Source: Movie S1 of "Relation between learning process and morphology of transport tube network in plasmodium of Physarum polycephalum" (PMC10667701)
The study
The authors give plasmodia (giant single multinucleate cells) of the slime mould Physarum polycephalum an agar bridge between two food blocks, once a day for several days. Bridges either contain quinine, an aversive chemical, or do not. The authors test for habituation and examine the cell's transport tubes (veins).

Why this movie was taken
It is the control, with no quinine in the bridge. Four panels, left to right, are Days 1 to 4; the left panel is black in the first frame, which the paper does not explain. In each panel the bottom disc is the start block, the square is the plain agar bridge and the top disc is the goal block. Discs are oat-extract agar, 18 mm across; the bridge is 18 × 18 mm. Each day's start block is the previous day's goal block, carrying the plasmodium. Greyscale transmitted light (yellow LED, about 580 nm), no stain, 25°C. Images were taken every 5 min; the clock at upper right gives stage time in minutes (not time since block placement), 0 to 895. No scale bar.

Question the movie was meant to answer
How does the plasmodium behave on a quinine-free bridge and on the blocks at either end, and does this differ between days?

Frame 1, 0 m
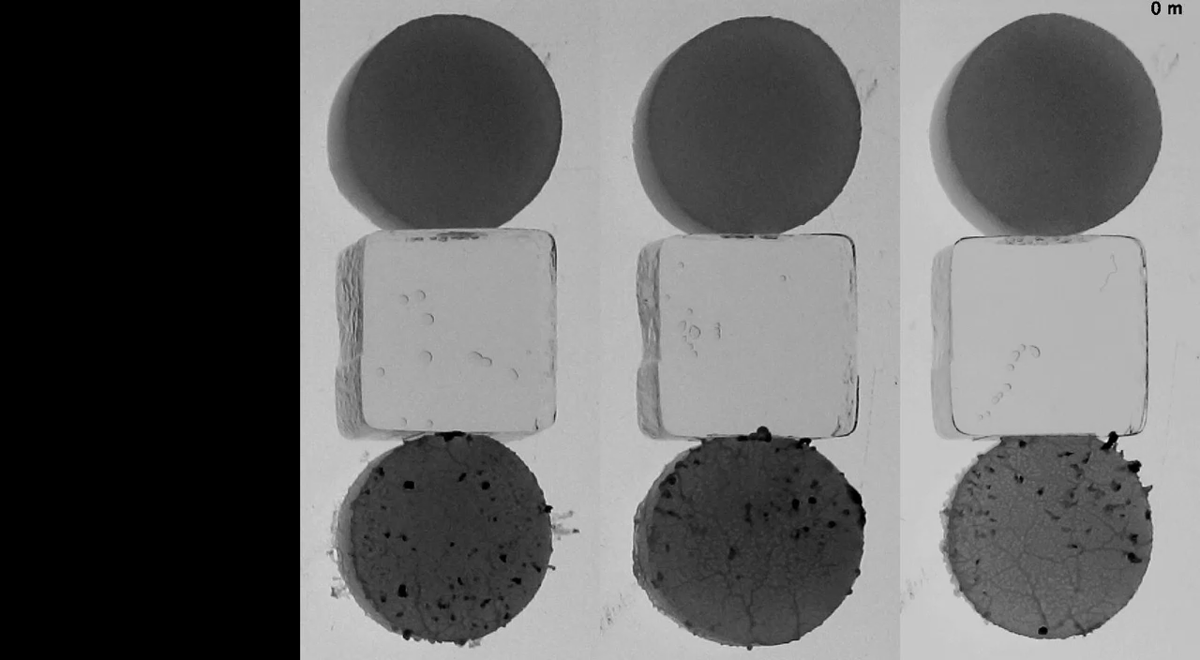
The plasmodium on each start block is one giant cell in which many nuclei share a single cytoplasm. From other work, its gel-like actomyosin cortex contracts rhythmically, with a period of a minute or two (PMC10234634), and drives cytoplasm back and forth through the veins. Where the cortex softens, this flow pushes out a thin advancing front, and veins carrying strong flow thicken behind it. Frames 5 min apart cannot resolve that oscillation, but they can show the slower advance and vein remodelling. With no quinine, the plain bridge tests how readily the cell leaves food, crosses a nutrient-free gap and colonises fresh oat agar, and whether mere daily repetition changes this.

Crossing has barely begun, and not equally. The Day 3 cell already has a small lobe reaching nearly 1 mm onto the bridge, a Day 4 clump bulges up to the bridge corner, and the Day 2 cell has only a flat clump at the junction. No vein is visible on the bridges, whose small round marks are probably bubbles, and the goal blocks look uncolonised. Branching veins, darker where protoplasm is thicker, are plain on Days 3 and 4 but faint on Day 2. Dense clumps, probably locally heaped protoplasm, dot the blocks. Day 1 is blank, so the cell's state there is unknown, and differences between days may partly reflect the state inherited from the previous day.

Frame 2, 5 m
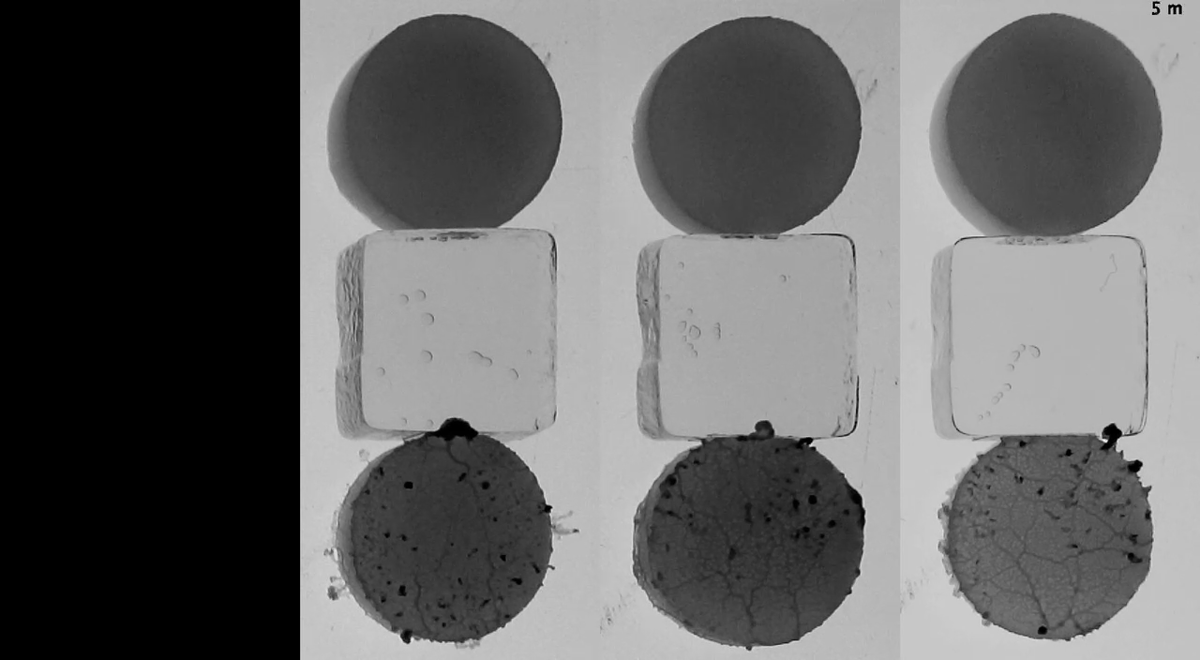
The plasmodium has begun to enter the bridge on Day 2, where the dense clump at the junction has swollen into a compact lobe reaching about 1 mm onto plain agar in 5 min. A winding vein now stands out on the start block directly behind it, and others nearby are clearer. Probably the cortex softened at the contact and cytoplasm driven in from the block inflated the lobe, widening the channels that supply it. A passing peak of the contraction rhythm could also fill veins, so this is not yet proof of lasting remodelling.

The Day 3 cell, whose lobe was already on the bridge at 0 m, adds only about 0.5 mm, and the lobe is paler in its middle, which suggests protoplasm there is beginning to spread thinner. On Day 4 the clump at the bridge corner swells into a dense lobe about 1 mm onto the agar. That the lobes arise from edge clumps supports the idea that these are heaped protoplasm. Day 3 thus started first but Day 2 grows fastest, and unknown placement times prevent comparing the cells' hesitation between days.

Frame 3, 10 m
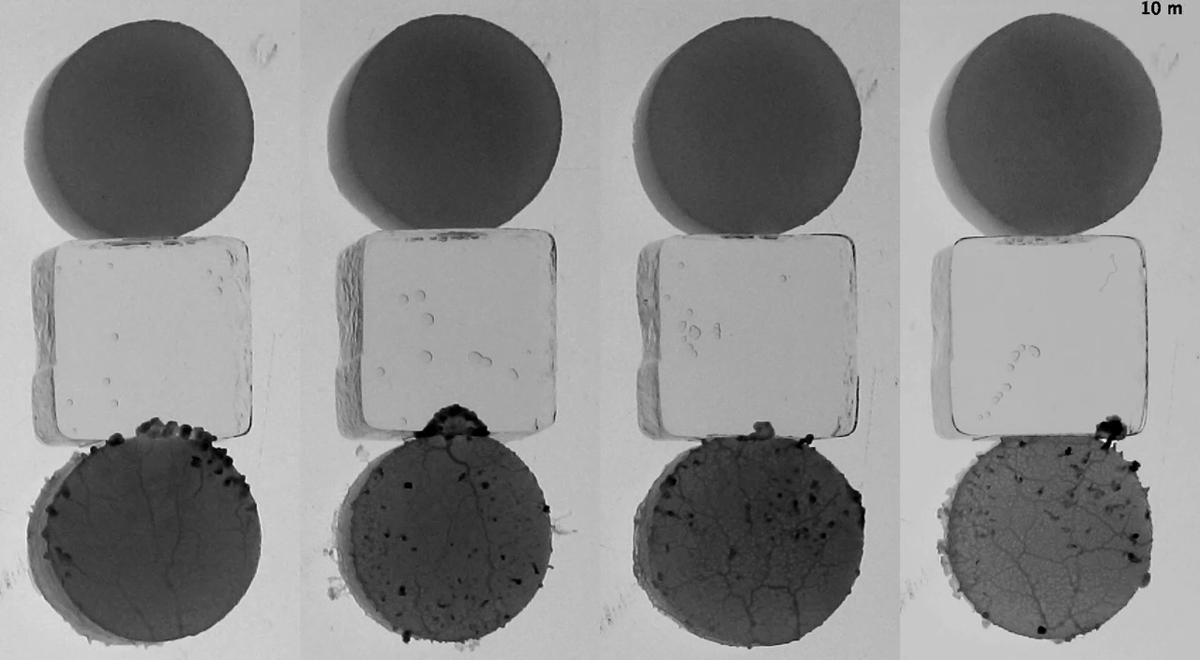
The Day 2 cell is turning its compact lobe into a spreading front: over 5 min it gains roughly another millimetre onto the plain agar and widens along the junction. Its edge is now scalloped into small dense knobs around a paler middle, so protoplasm is probably breaking forward at many soft points in the cortex while the sheet behind thins. The vein leading into it remains distinct, which favours sustained supply over a passing contraction peak, though two time points cannot settle this.

Day 1 is now visible, and its cell is already on the bridge with a row of similar knobs across much of the contact; when it crossed is unknown. Long veins run toward that edge, and dense clumps crowd the nearby rim, suggesting protoplasm massed near the exit.

The Day 3 lobe has paled with little advance, so its contents are probably thinning. Day 4's corner lobe enlarges slightly. All goal blocks still look uncolonised.

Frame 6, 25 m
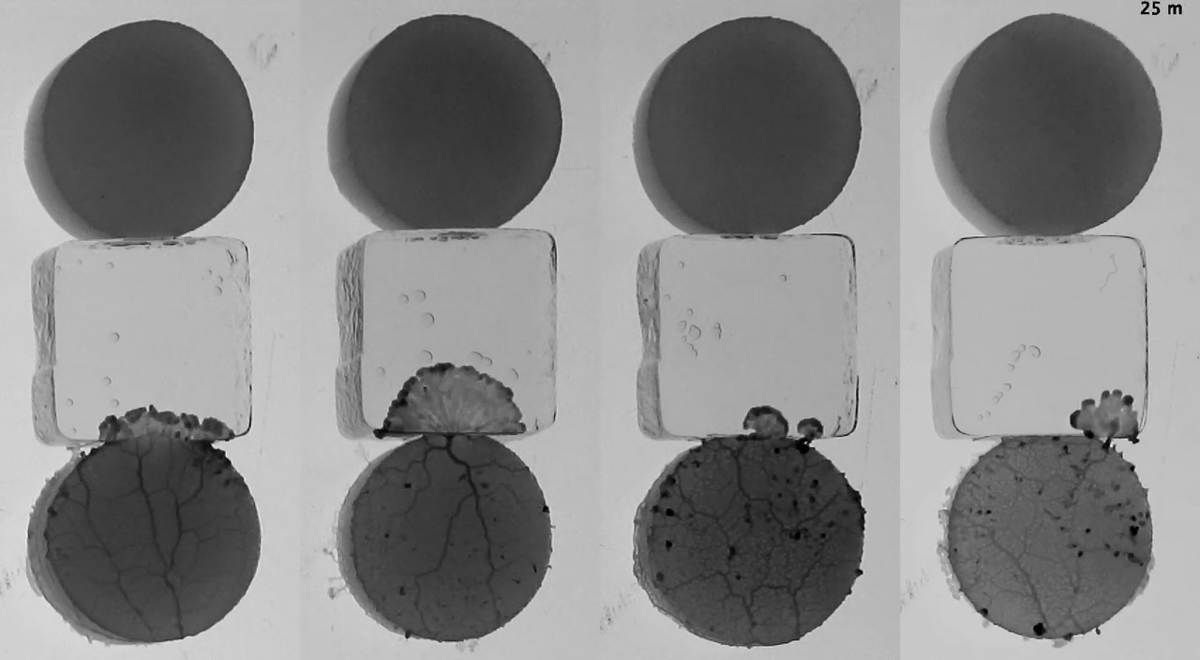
The Day 2 cell is now moving its mass onto the bridge. Its front advances nearly 4 mm in 15 min, and the lobe opens into a fan roughly twice as wide, with a dense, scalloped rim and a thin interior crossed by radial streaks, probably the first flow channels. On the start block, the dense clumps dwindle while veins thicken into a tree converging on the crossing point. This supports clumps being mobile protoplasm that drains into the veins. Because the thickening persists over successive frames, it is more likely remodelling under sustained flow than a passing contraction peak.

Day 1 shows similar coupling: rim clumps shrink and converging veins strengthen, but its front advances only about 1 mm, with knobs thinning into a low sheet. Day 4's corner lobe breaks into blunt fingers about 2 mm farther out. Day 3's lobe grows modestly and a second emerges beside it, while its block keeps many clumps, suggesting less mass has been mobilised. The leads do not follow day order, and no cell has reached its goal block.

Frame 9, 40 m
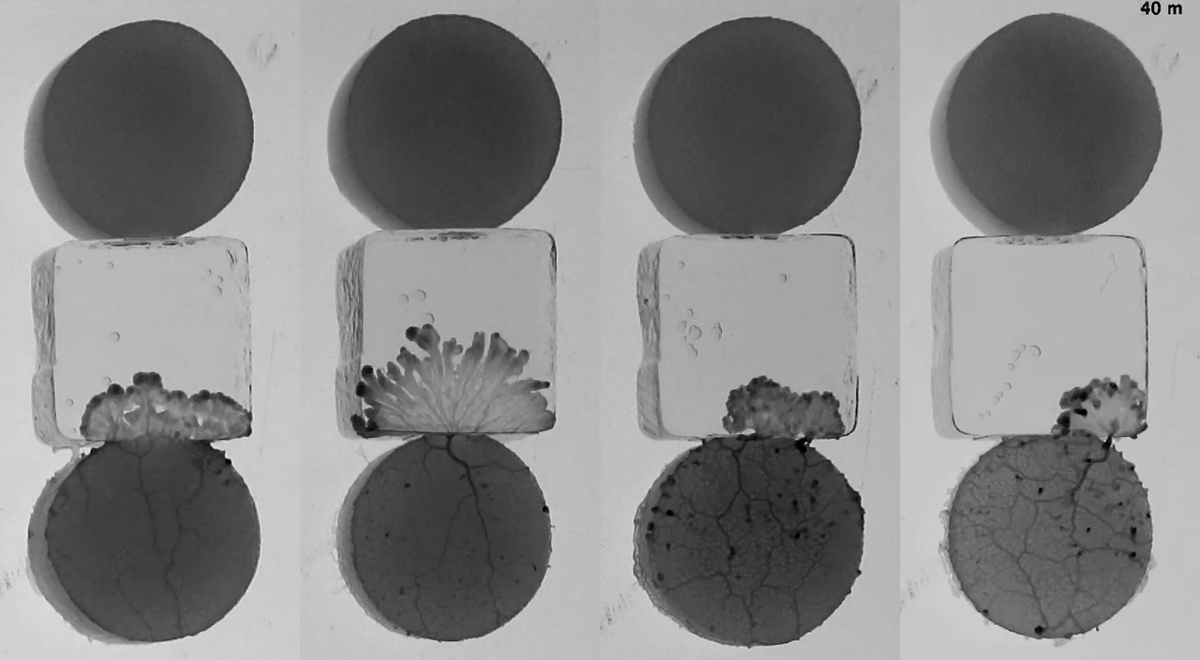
The Day 2 cell is changing from a continuous fan into a fingered front, gaining about 3.5 mm in 15 min. Its rim knobs first separate, then lengthen into dense-tipped fingers, while radial channels sharpen behind them. Probably flow concentrates in low-resistance channels, feeding some tips while the cortex between them stiffens and lags.

On its start block, side veins fade but the trunk at the crossing persists. Day 1 veins fade more broadly as its front gains about 3 mm and gaps open in the sheet behind. I should temper my earlier reading: some of the vein thickening was probably temporary filling during export, with the channels now draining or narrowing.

On Day 3, the two lobes merge and advance about 2.5 mm, fed by clearer block veins. Day 4 gains only about 1 mm forward and spreads mostly sideways, although its supply vein thickens and block clumps dwindle, so mobilisation there is probably still building. No goal block is reached, and progress still does not follow day order.

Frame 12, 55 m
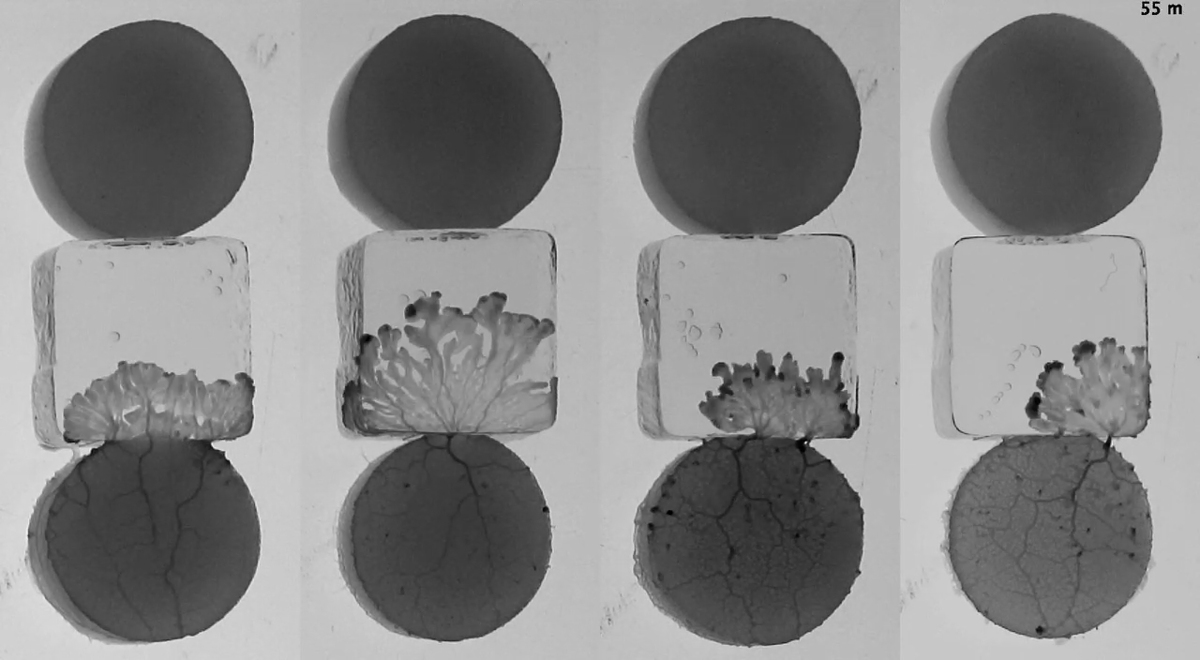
The Day 2 cell is reconnecting its fingered front as it advances about 3 mm. Neighbouring tips broaden and meet, enclosing bare gaps, so tree-like channels are becoming a looped network. Fusion is easy because all the tips belong to one cell, and loops probably give flow alternative routes. Darker channels now fan from the crossing point, suggesting veins forming within the sheet.

Day 3 now undergoes the fingering Day 2 showed earlier: its knobby rim splits into dense-tipped fingers, gaining about 2.5 mm, while block veins thicken and clumps dwindle. Day 4, fed by its persistent trunk, accelerates to about 3.5 mm, supporting the idea that its mobilisation was still building.

Day 1 gains only about 1 mm and its rim thins, yet its faded block veins darken again and one continues onto the bridge. That corrects my draining reading: the fading was reversible, probably varying fill or calibre rather than loss of the veins. No cell has reached its goal block.

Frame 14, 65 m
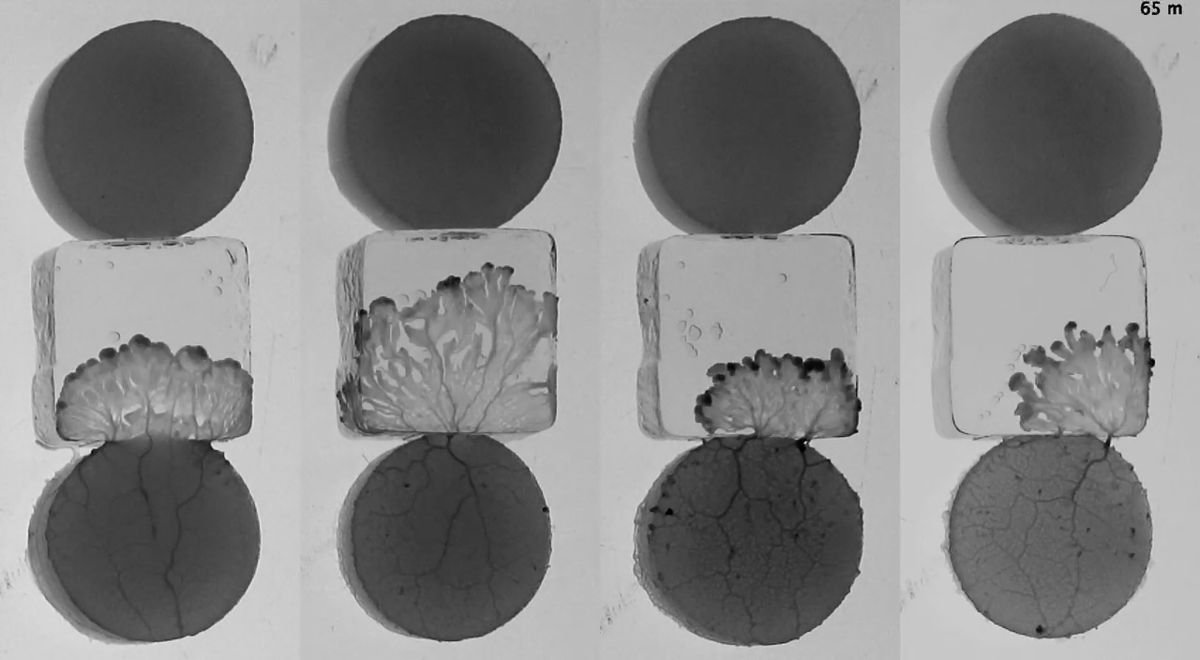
The Day 1 cell is resupplying its thinned front and advancing again. The rim swells into dense, rounded caps and gains about 2.5 mm in 10 min, after only about 1 mm in the previous 15. The block veins had darkened before this surge, and the central one remains continuous onto the bridge, so protoplasm delivered through them probably refilled the rim. This supports reversible vein filling.

Day 2 gains another 2.5 mm or so, leaving about 3 mm to its goal. Its dense tips broaden, while the fan's interior keeps its loops and radial channels.

The Day 3 cell hardly moves forward; its fingers thicken and crowd into a denser rim, so incoming protoplasm is probably accumulating there rather than extending the front. Day 4 does the reverse, splitting its margin into dense-tipped fingers about 1.5 mm farther out while its block clumps dwindle. The fronts thus alternate between filling and extending, out of step between days, so short-interval speeds are poor evidence of learning.

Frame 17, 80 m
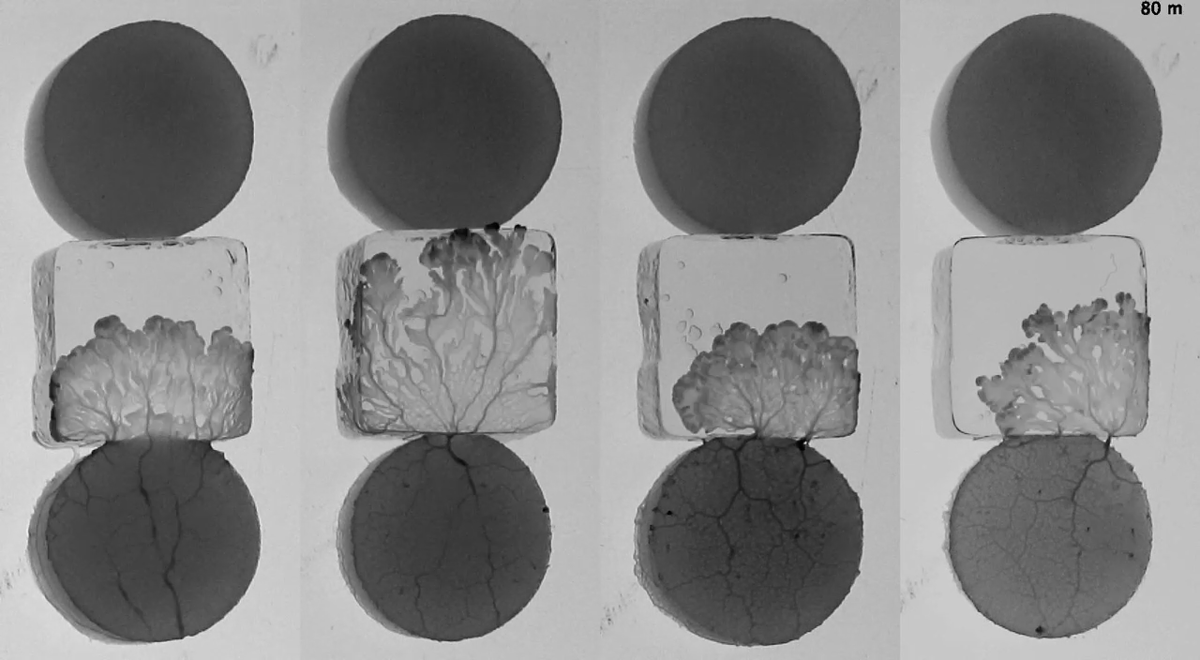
The Day 2 cell has crossed the bridge. Its leading fingers gain nearly 4 mm, and dense knobs now sit at the far edge against the goal block, although no spread onto the oat agar is visible yet. The channels feeding those tips darken into continuous veins while the film between them thins and gaps widen. On the start block the trunk nearest the crossing thickens as a side branch fades. Flow is probably concentrating in a few wide veins, which carry more for the same pressure. Attraction to diffusing nutrients could also favour the central tips, but Day 2 alone cannot show that.

Day 3 supports the filling-then-extending idea: its dense rim opens after 70 m into broad, paler lobes, gaining about 2.5 mm forward and 2 mm sideways, so stored protoplasm probably spread outward.

Day 4's fingers broaden and rejoin around enclosed gaps, its fan widening about 3 mm sideways. Day 1 advances about 2 mm as its block veins thicken, so supply continues. Days 1, 3 and 4 remain short of their goals.

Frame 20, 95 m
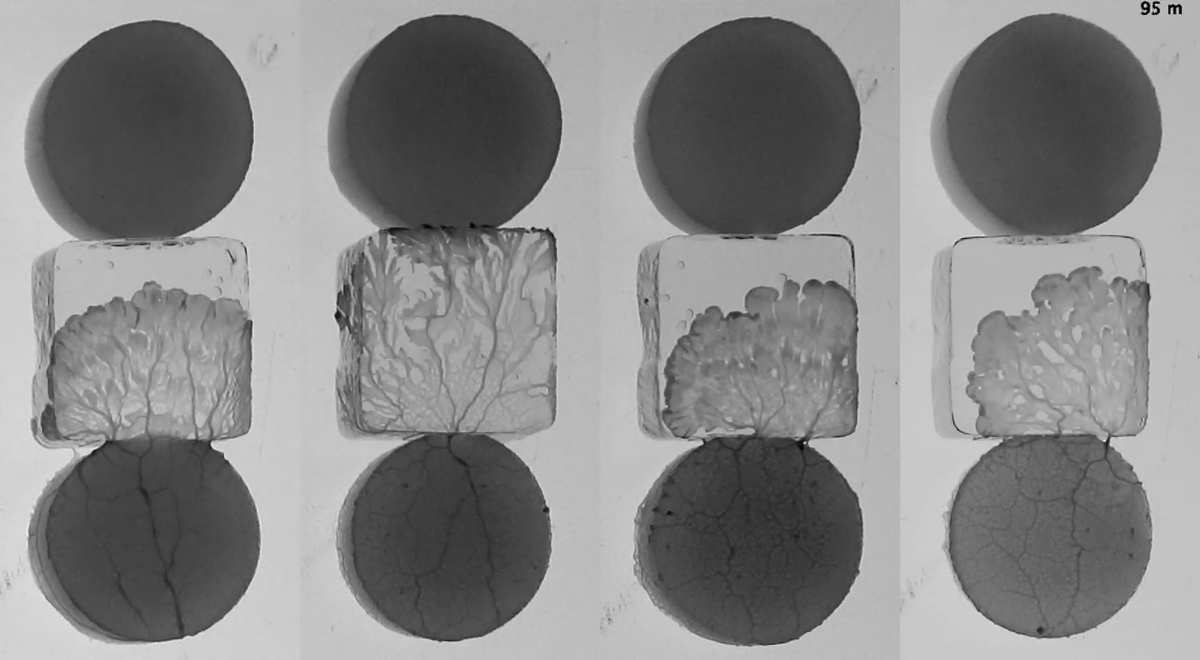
The Day 2 cell is massing protoplasm against its goal block rather than spreading onto it. Its central tips merge into a dense band along the far edge by 85 m, and small knobs then protrude at the contact, but no sheet is visible on the oat agar, though a thin film would be hard to see on such a dark block. Side fingers also reach the far edge, which weakens my idea that nutrients favoured the central tips.

On Day 3, dense knobs open into broad, pale lobes that advance about 3.5 mm near one side, while a denser band stays where the earlier front stood. The cell is therefore probably extending by thinning fresh protoplasm, leaving some behind. Its block veins fade, as do Day 4's, whose fingers merge into pale lobes about 2.5 mm farther out, closing some gaps. Both fronts are probably spending stored protoplasm as inflow eases. Day 1 gains about 3 mm, its veins little changed.

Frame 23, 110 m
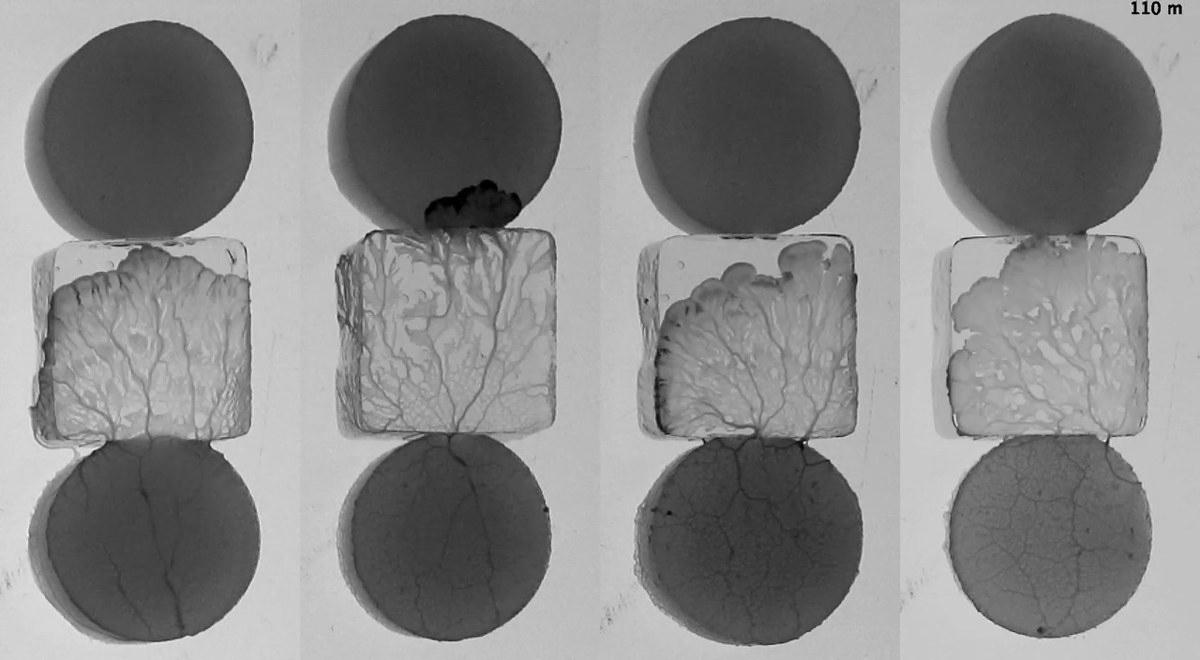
The Day 2 cell begins colonising its goal block. A dense knob emerges on the oat agar by 100 m, then neighbouring knobs join into a scalloped lobe about 8 mm wide and 4 mm deep by 110 m. The dense band at the bridge edge disperses as the knob emerges, so stored protoplasm probably fed this outgrowth. The lobe stays compact and thick, unlike the thin bridge sheets, perhaps because food favours massing or because slower spreading lets inflow pile up.

The Day 3 cell loses the denser band behind its front between 100 and 105 m, while radial veins sharpen and block veins darken. The band was therefore a temporary store rather than material left behind, and the sheet is probably organising into channels as supply resumes. Its leading lobe gains about 3.5 mm.

Day 4's pale sheet reaches the far edge and one side of the bridge while its block veins remain thin, so it is probably still spending stored protoplasm. Day 1 gains about 3 mm, ending just short of the far edge, with clearer bridge veins.

